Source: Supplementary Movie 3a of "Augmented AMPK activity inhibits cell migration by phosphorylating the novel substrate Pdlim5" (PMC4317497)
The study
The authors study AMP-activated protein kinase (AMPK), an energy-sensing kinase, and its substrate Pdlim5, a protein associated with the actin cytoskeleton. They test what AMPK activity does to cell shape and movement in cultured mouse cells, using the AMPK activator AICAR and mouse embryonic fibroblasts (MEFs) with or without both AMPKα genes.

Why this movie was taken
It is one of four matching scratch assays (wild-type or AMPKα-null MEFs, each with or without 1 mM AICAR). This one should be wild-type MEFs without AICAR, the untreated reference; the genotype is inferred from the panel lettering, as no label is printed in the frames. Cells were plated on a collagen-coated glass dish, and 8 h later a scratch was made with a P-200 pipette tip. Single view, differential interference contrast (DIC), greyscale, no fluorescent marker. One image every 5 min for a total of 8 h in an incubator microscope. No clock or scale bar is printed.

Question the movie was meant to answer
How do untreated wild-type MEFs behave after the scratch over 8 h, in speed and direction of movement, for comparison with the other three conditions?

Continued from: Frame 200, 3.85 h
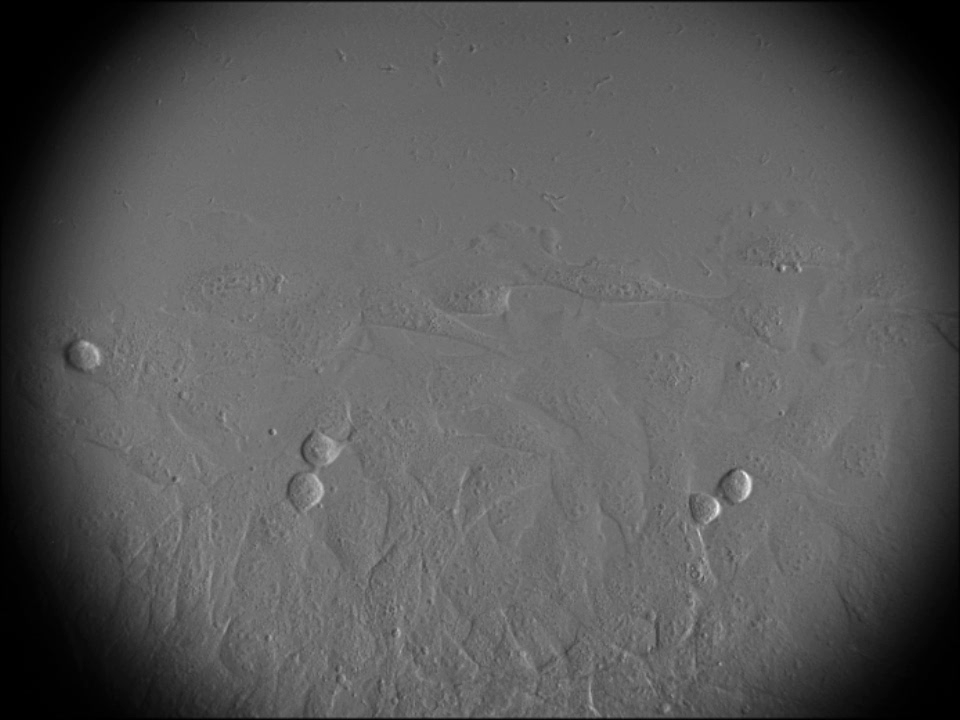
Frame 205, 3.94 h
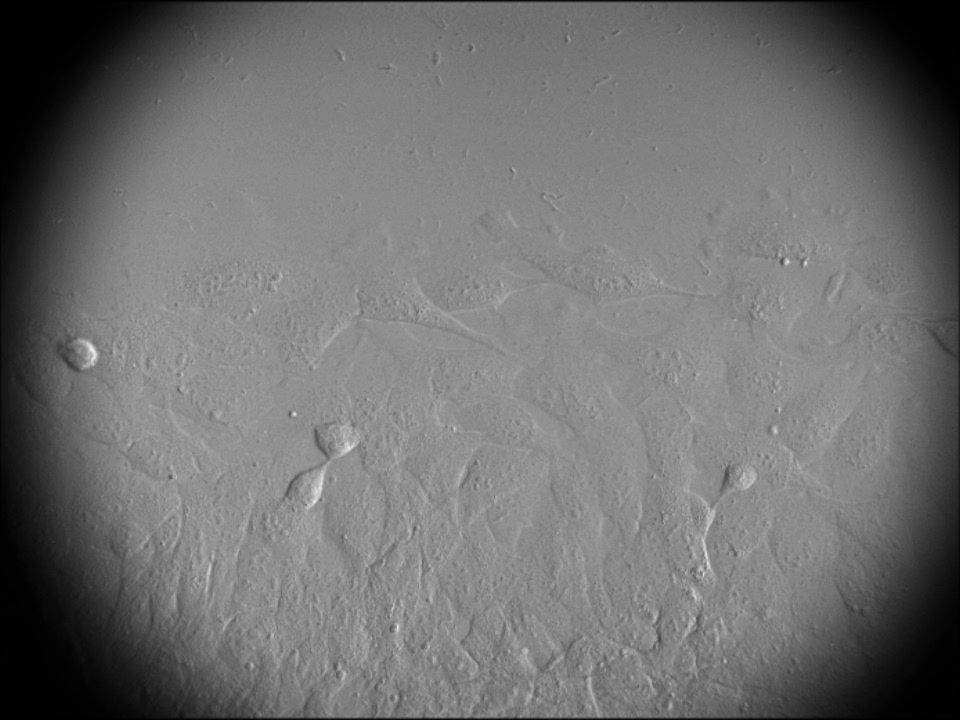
Both deep sister pairs are leaving mitosis and starting to respread, within about one imaging interval. Behind the granular leader, the two spheres become teardrops tapering toward each other, joined by a fine bridge. One broadens while the other's far end merges into the layer, so they probably regain adhesion away from the cleavage plane and stretch the midbody between them. Whether such opposed traction hastens the final cut depends on the cell: it was proposed to help break the bridge in Swiss 3T3 fibroblasts, yet tension delays abscission in HeLa cells (PMC9730121). The bridge is still intact here.

In the older pair, the tethered daughter flattens along its old tail, leaving a drawn-out strand to its rounder sister. This supports retained attachments guiding respreading, and unequal recovery again. The lone margin daughter stays spherical, so its delay looks increasingly unusual.

The front gains little ground. The spindle-shaped leader's body shortens and broadens while its long trailing process persists, and the formerly stalled leader ruffles at its rim. A slight focus difference makes the thinnest lamellae hard to compare, so their apparent fading is not evidence of retraction.

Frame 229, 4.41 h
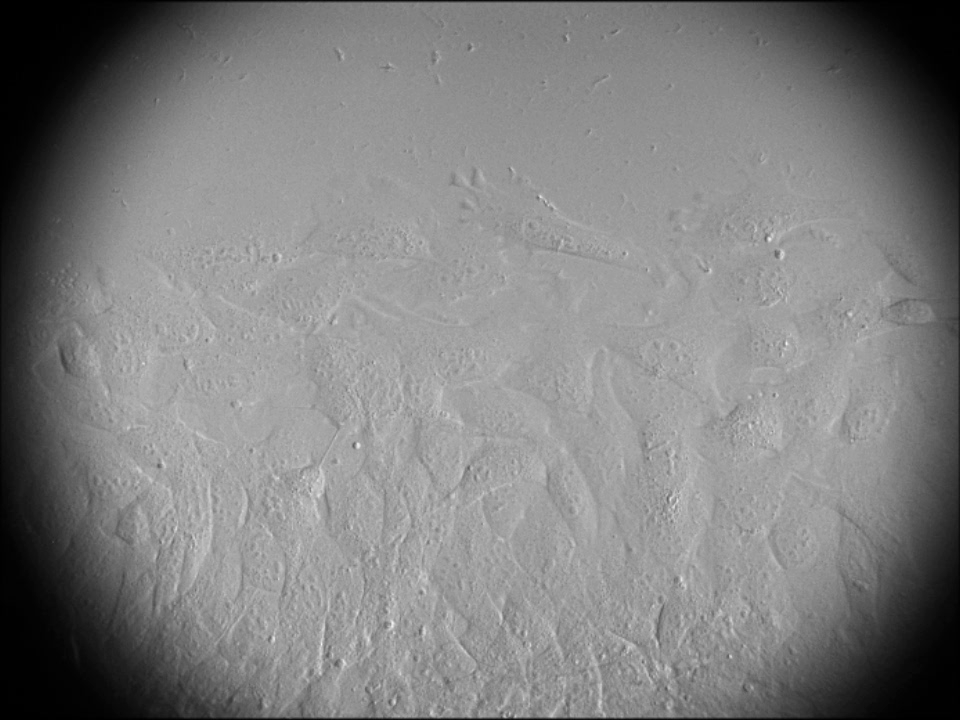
The last margin daughter has regained adhesion, so failing health now looks unlikely. It stays spherical until 4.25 h, about 2 h after cleavage, then flattens between 4.25 and 4.33 h and is angular with a thin skirt by 4.41 h. A long wait followed by abrupt spreading suggests its adhesions took hold cooperatively once it reached collagen, though what held it back is not visible.

Behind the granular leader, the deep sisters flatten and draw apart by 4.17 h, one moving gapward. A thin strand runs from the other toward its sister at 4.41 h; it could be a persisting midbody bridge or a retraction fibre, so abscission remains unsettled. The older deep pair also flattens into the layer.

The front gains clear ground. The neighbour with the gathered rear moves its body gapward behind a broad lamella, its taut tail largely withdrawn. The spindle-shaped leader shortens its trailing process while sending out a ruffled, fingered front, consistent with the rear anchorage yielding to contraction.

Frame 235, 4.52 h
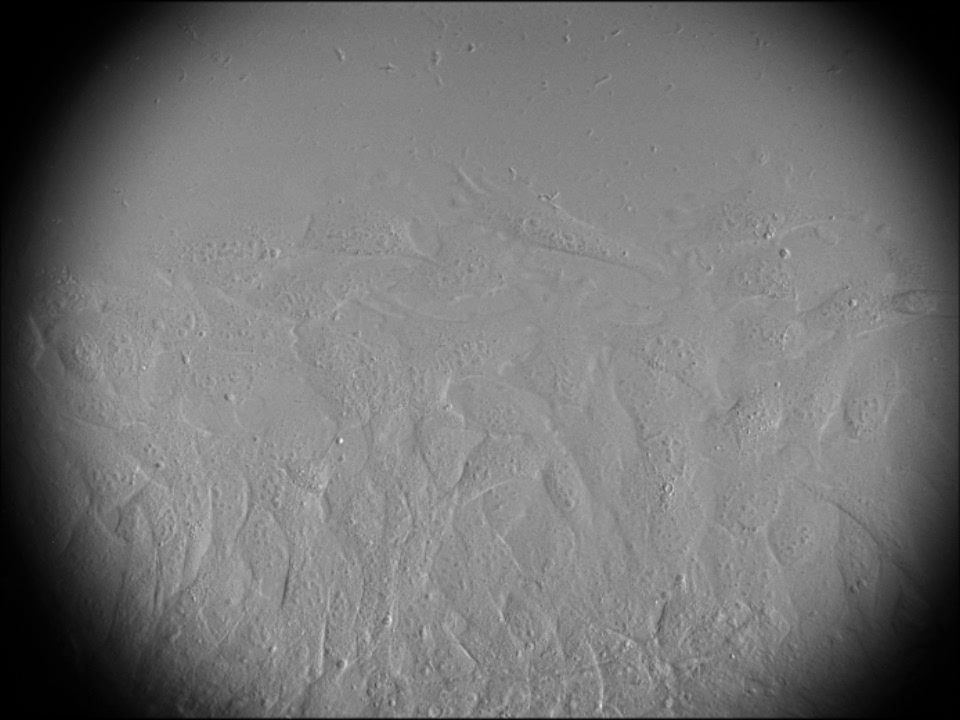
The last margin daughter is finishing its return to the layer: the thick, angular body of 4.41 h is now flat enough to show its granular interior, and a thin sheet with a folded rim borders it on the side along the margin. Such quick flattening supports cooperative rebuilding of adhesions, with the rounding cortex relaxing as new contacts take the load.

Behind the granular leader, the daughter that carried the thin strand also broadens and loses height. The strand becomes shorter and fainter but is still traceable, as expected if the cell is spreading along it or reeling it in. A retraction fibre or a midbody bridge remains possible, so abscission is still unsettled. Nearby, one follower tapers into a spindle with a taut side edge, probably under tension along its length.

The leaders' bodies hardly advance. The spindle-shaped leader's fingered front now shows only a few folds, but lower contrast and a slight focus change mean this is not firm evidence of retraction.

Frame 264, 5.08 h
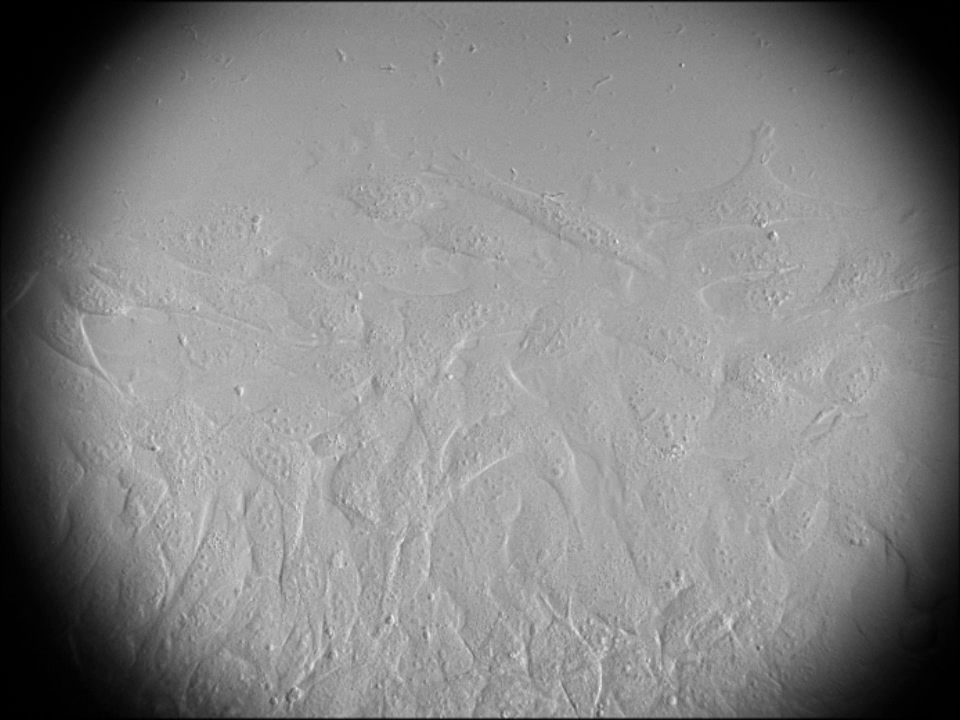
The front is advancing unevenly as leaders change which end of the adhesion cycle they occupy. The neighbour with the gathered rear gains the most: it gives up its taut back edge, draws its body into a compact granular oval by 4.89 h, and lies further into the gap at 5.08 h behind a thin ruffled lamella. Rear release with myosin contraction probably lets the body catch up with its protrusion. Beside it, the spindle-shaped leader narrows and lengthens with little net gain, so tension between its two ends persists.

On that leader's other side, a broad front reaches into the gap by 4.79 h, then becomes a single ruffled tip between smooth concave edges by 4.89 h. Contractile actin bundles probably pull the membrane inward between anchored points.

Behind the margin, a follower becomes a taut spindle and moves gapward, leaving a long tail in the layer. A deeper cell, almost certainly the rounder daughter of the pair that separated at 3.61 h, has moved gapward, is compact at 4.79 h and then flattens. So soon after its own birth it is unlikely to be entering mitosis, so this thickening is better read as contraction during migration.

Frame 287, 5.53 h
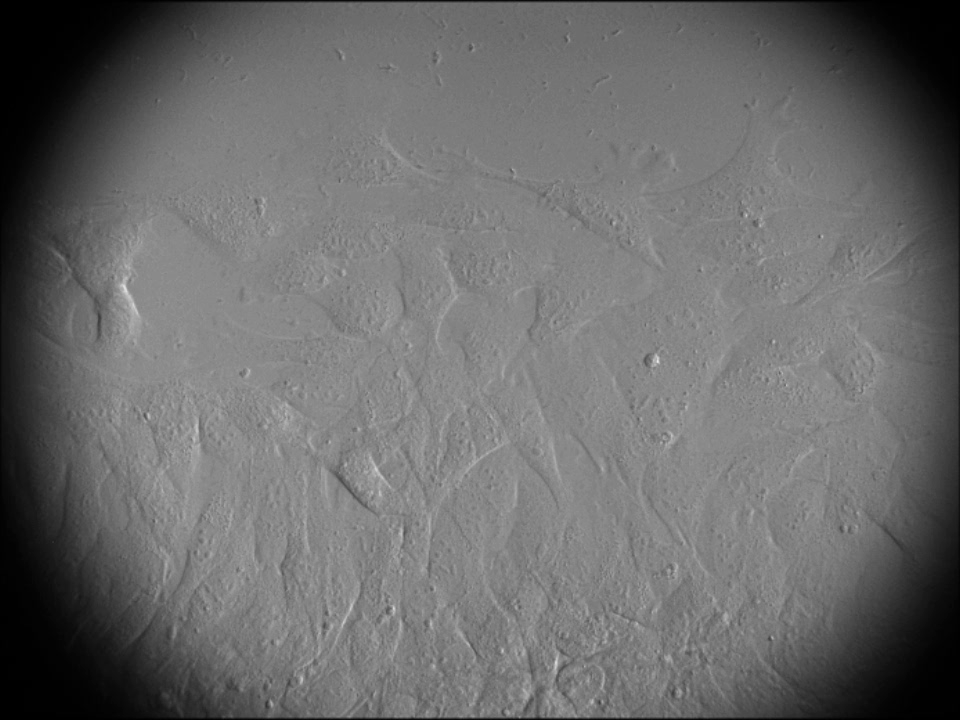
The front keeps advancing, but it loses continuity at the end of the margin beyond the granular leader. A cell there, still flat at 5.45 h and joined by long strands to cells along the margin, draws up by 5.53 h into a thick body with a narrow waist. A smooth space with only fine residual lines opens beside it, probably because its lateral adhesions failed under actomyosin tension and it recoiled. Its waist resembles cleavage, but no rounded cell is seen beforehand, so I favour contraction; daughters would prove otherwise.

The leader with the gathered rear moves its body gapward again. The single ruffled tip splits into two diverging tips with concave edges on either side, as actin protrusion restarts at separate anchored points. Beside the spindle-shaped leader, a lobed ruffle extends into the gap while that leader's body hardly moves.

Behind them, followers narrow by 5.24 h, then move up and flatten. Deeper, an angular cell thickens abruptly by 5.53 h; mitotic entry is possible but unproven.

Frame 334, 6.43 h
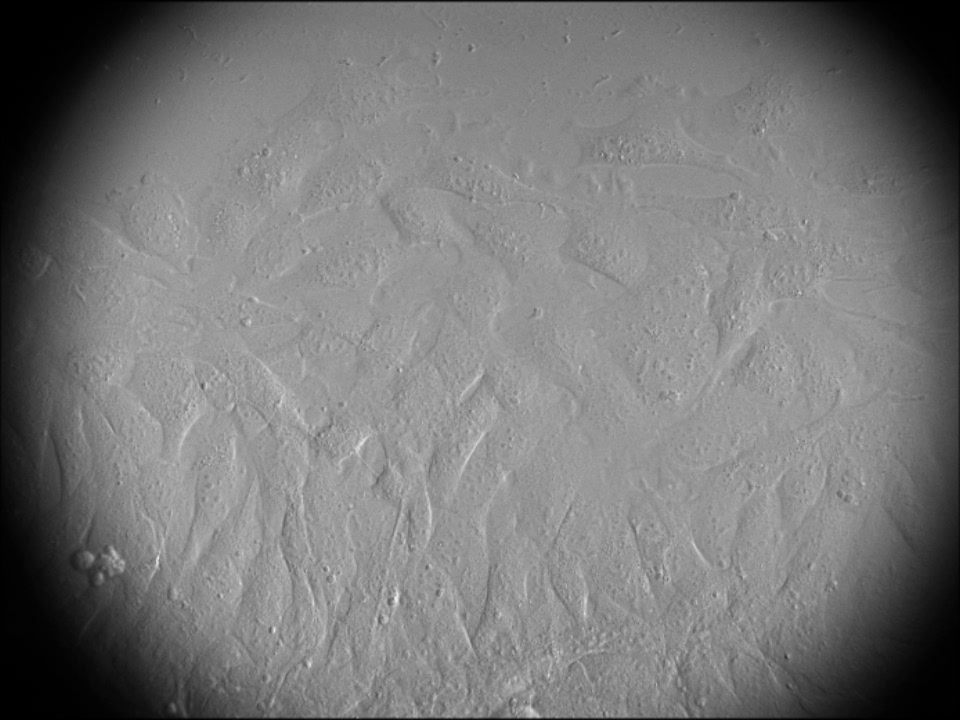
Division, probable cell death and migration run side by side, and the front gains clear ground. The deep angular cell was entering mitosis: it is nearly spherical by 5.76 h and two daughters by 5.87 h. By 6.43 h one has elongated and nearly flattened, while its sister remains thick and angular, with a fine strand still between them. Deep at one side of the layer, where cells lay flat at 6.09 h, a thick blebbing body stands up by 6.20 h and is a cluster of round fragments by 6.43 h. This looks like apoptosis, in which actomyosin contraction drives blebbing, though no death marker is present and a dying cell settling from the medium is possible.

The granular leader, beside the newly opened space, thickens by 5.64 h, keeps tapered ends, then shows a cleft at 6.09 h and two bodies at 6.20 h that soon flatten. This is probably cleavage without full rounding. The waisted cell beyond it reflattens by 5.84 h, and cannot be counted confidently as one cell or two, so my case against its cleavage was too strong. Spreading cells now largely fill the space.

The spindle-shaped leader loses its long gapward end, compacts by 5.76 h and swings forward by 5.87 h, finally lying crosswise behind fresh ruffles. Anchorage failure probably ended its tug-of-war. The two-tipped leader's body also catches up with its protrusions.

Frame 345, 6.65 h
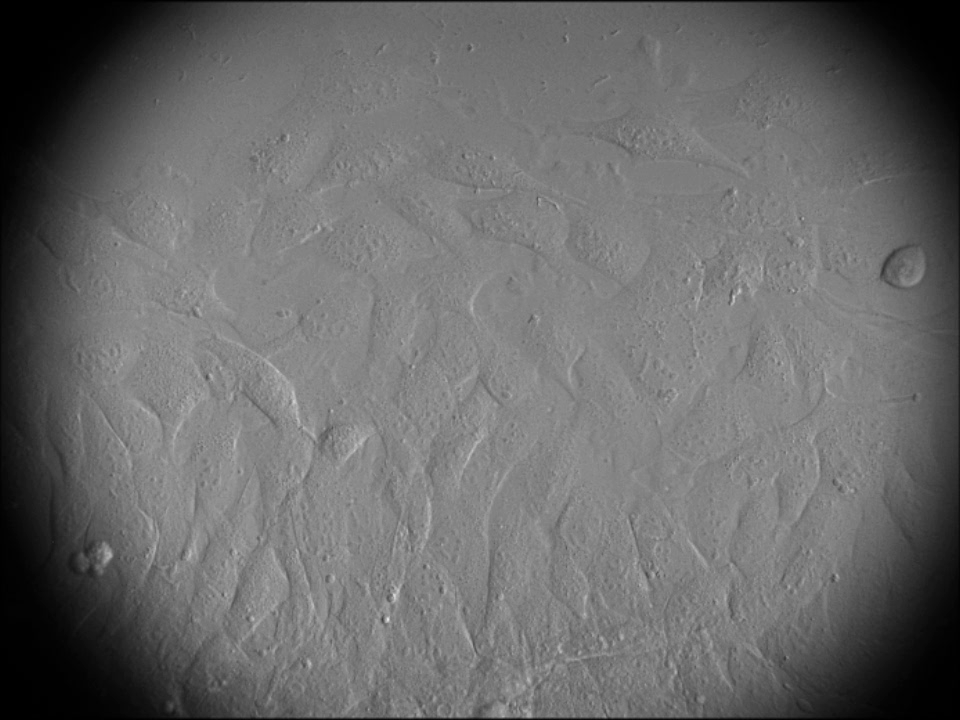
The front is exchanging old anchorages for new ones while another cell probably enters mitosis. At the end of the margin opposite the granular leader's daughters, a previously flat cell stands up as a thick, angular body by 6.53 h, holds that shape at 6.57 h, then is nearly spherical with one short point at 6.65 h. This fits adhesions disassembling under a stiffening cortex, but detachment remains possible until it divides.

Behind the margin, a follower keeps its long tail until 6.57 h. By 6.65 h the tail is gone and the body is shorter with a crumpled surface, so its rear adhesion probably failed abruptly and left excess membrane as it recoiled.

A leader lying crosswise sends a ruffled protrusion well into the gap, while its body becomes a tapered spindle tethered at the rear; protrusion is outrunning its body again. Deep in the layer, the angular daughter of the 5.87 h division smooths into a compact teardrop but is still not flat. Its sister has already spread, so this is delayed respreading rather than a new mitosis, and it repeats the unequal recovery of earlier pairs. The dying cell's fragments stay where they formed.

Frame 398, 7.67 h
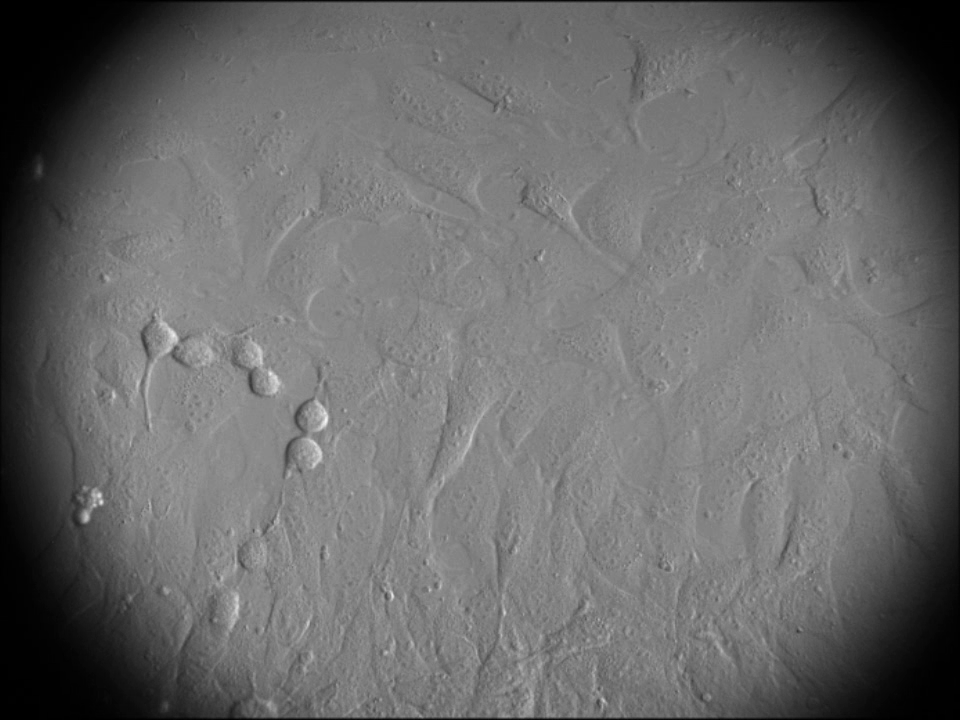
Mitosis surges, mostly in one patch well behind the margin, while the front keeps advancing. There, four cells that had been flat or elongated round up and cleave between about 7.0 and 7.67 h. The first is spherical by 7.00 h and two daughters by 7.15 h; the last goes from a thick lens at 7.50 h to two spheres at 7.67 h. Cells at both ends of the front divide too: the one that had rounded is two by 7.00 h, ruling out simple detachment, and at the other end a flat cell draws into a teardrop by 6.88 h and is two by 7.11 h. Neighbours may share cycle timing through common ancestry or recent replating; chance remains possible. The patch daughters recover unevenly: the deepest pair is already flattening, one daughter is drawn out along an old tail, and others remain round. The teardrop daughter from the earlier deep division has finally flattened by about 7.1 h.

Meanwhile, the tapered leader loses its long tail between 7.11 and 7.21 h, probably as a rear adhesion gives way, and its body moves gapward with its neighbours. Proliferation may help keep the layer populated, but dividing cells pause, so the advance still reflects migration.

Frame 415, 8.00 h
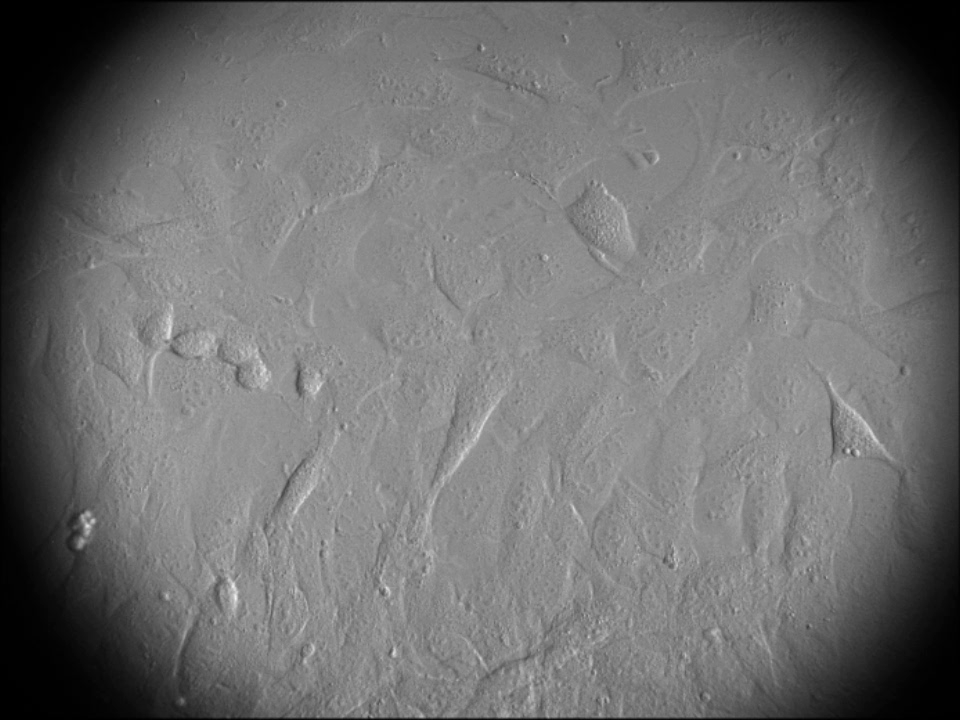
The patch of recent divisions is returning to interphase adhesion as the recording ends. The last sister pair goes fastest: still two spheres at 7.73 h, they draw apart by 7.85 h, become a lens and a triangular cell joined by a fine bridge at 7.88 h, and are well separated at 8.00 h, one now a long spindle along its old strand. Opposed traction probably stretched the midbody; a faint strand remains, so abscission is unproven. The other daughters flatten more gradually, and the tethered one shortens its tail.

Behind the leaders, a follower with a long tail thins by 7.85 h. Between 7.94 and 8.00 h, the rounded-triangular cell pressed against that tail becomes thick and angular while the tail stays in place, so this is not the tailed cell recoiling. Nearer the edge of the view, another cell becomes a taut triangle on strands. Mitotic entry or contraction could explain both; the movie ends before cleavage could decide.

Over 8 h, these cells made persistent but stop-and-go gapward progress without AICAR, the reference for the other conditions.

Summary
These presumably wild-type fibroblasts fill the scratched space by repeated cycles of protrusion, adhesion, contraction and rear release. At 0 h the margin cells already extend ruffled sheets over bare collagen. By 1 h their bodies follow, while neighbours move up and keep the layer mostly continuous. Actin assembly probably drives the fronts and myosin II the rear release, although no molecule is labelled.

Individual leaders stall when opposing anchorages seem to hold them. One stretched between two ends gains little until it loses its long gapward end by 5.76 h, then swings forward. Other leaders advance meanwhile, so the front progresses through 1.93, 3.85 and 5.08 h, and by 8 h cells occupy nearly the whole view.

Division runs alongside migration. A margin leader rounds by 1.93 h and divides by 2.30 h, deep pairs appear by 1.47, 3.61, 3.85 and 5.87 h, and six cells divide between about 6.9 and 7.67 h, four of them in one patch. Rounded cells pause and then re-adhere, so division repopulates the layer while migration extends it. Loss occurs too: one deep cell blebs and fragments between 6.20 and 6.43 h, probably by apoptosis.

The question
Partly answered. Untreated cells move persistently toward the gap as a group, though individuals stall, veer or lie crosswise. The median front gains about 7 to 8 rounded-cell diameters by 6.3 h, near 1.2 per hour, slower in the first hour and fastest from about 1.3 to 4.6 h. It reaches the edge of the view by about 7.4 h, so late speed and closure cannot be judged. Without a scale bar this cannot become a reliable absolute speed, and the clock is uncertain too: the clip holds only 73 distinct images, which at one per 5 min would span 6 h rather than 8 h and make every rate about a third higher. In the three matching movies, over the same span and assuming equal magnification, the front gains only about 3 to 5 such diameters. One field per condition and inferred genotypes make that suggestive, not a measure of what AMPK or AICAR changes.

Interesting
Sister cells re-adhere unequally. After the margin division, one daughter flattens by 3.38 h, but the other stays spherical until 4.25 h; the first deep pair differs, and after the 5.87 h division one daughter is nearly flat by 6.43 h while the other stays thick until about 7 h. Unequal inheritance of retraction fibres or adhesion components could explain this. The delay is clear, its cause a guess. Paxillin and membrane reporters, with daughters dividing on patterned collagen, would test it.

Six divisions fall between about 6.9 and 7.67 h, four in a patch behind the margin and one at each end of the front. Shared ancestry, replating synchrony, altered density or chance could explain them; the end divisions hint at a shared time as well as a shared place. The burst is clear, but its significance is uncertain. FUCCI imaging with lineage tracking across many fields, compared with randomised division positions and times, would test it.

The granular leader probably divides without full rounding between 5.64 and 6.32 h, possibly because strong adhesions persist through mitosis. Confidence is moderate, since overlap could mislead. Histone and paxillin reporters would confirm division and show whether adhesions remain.

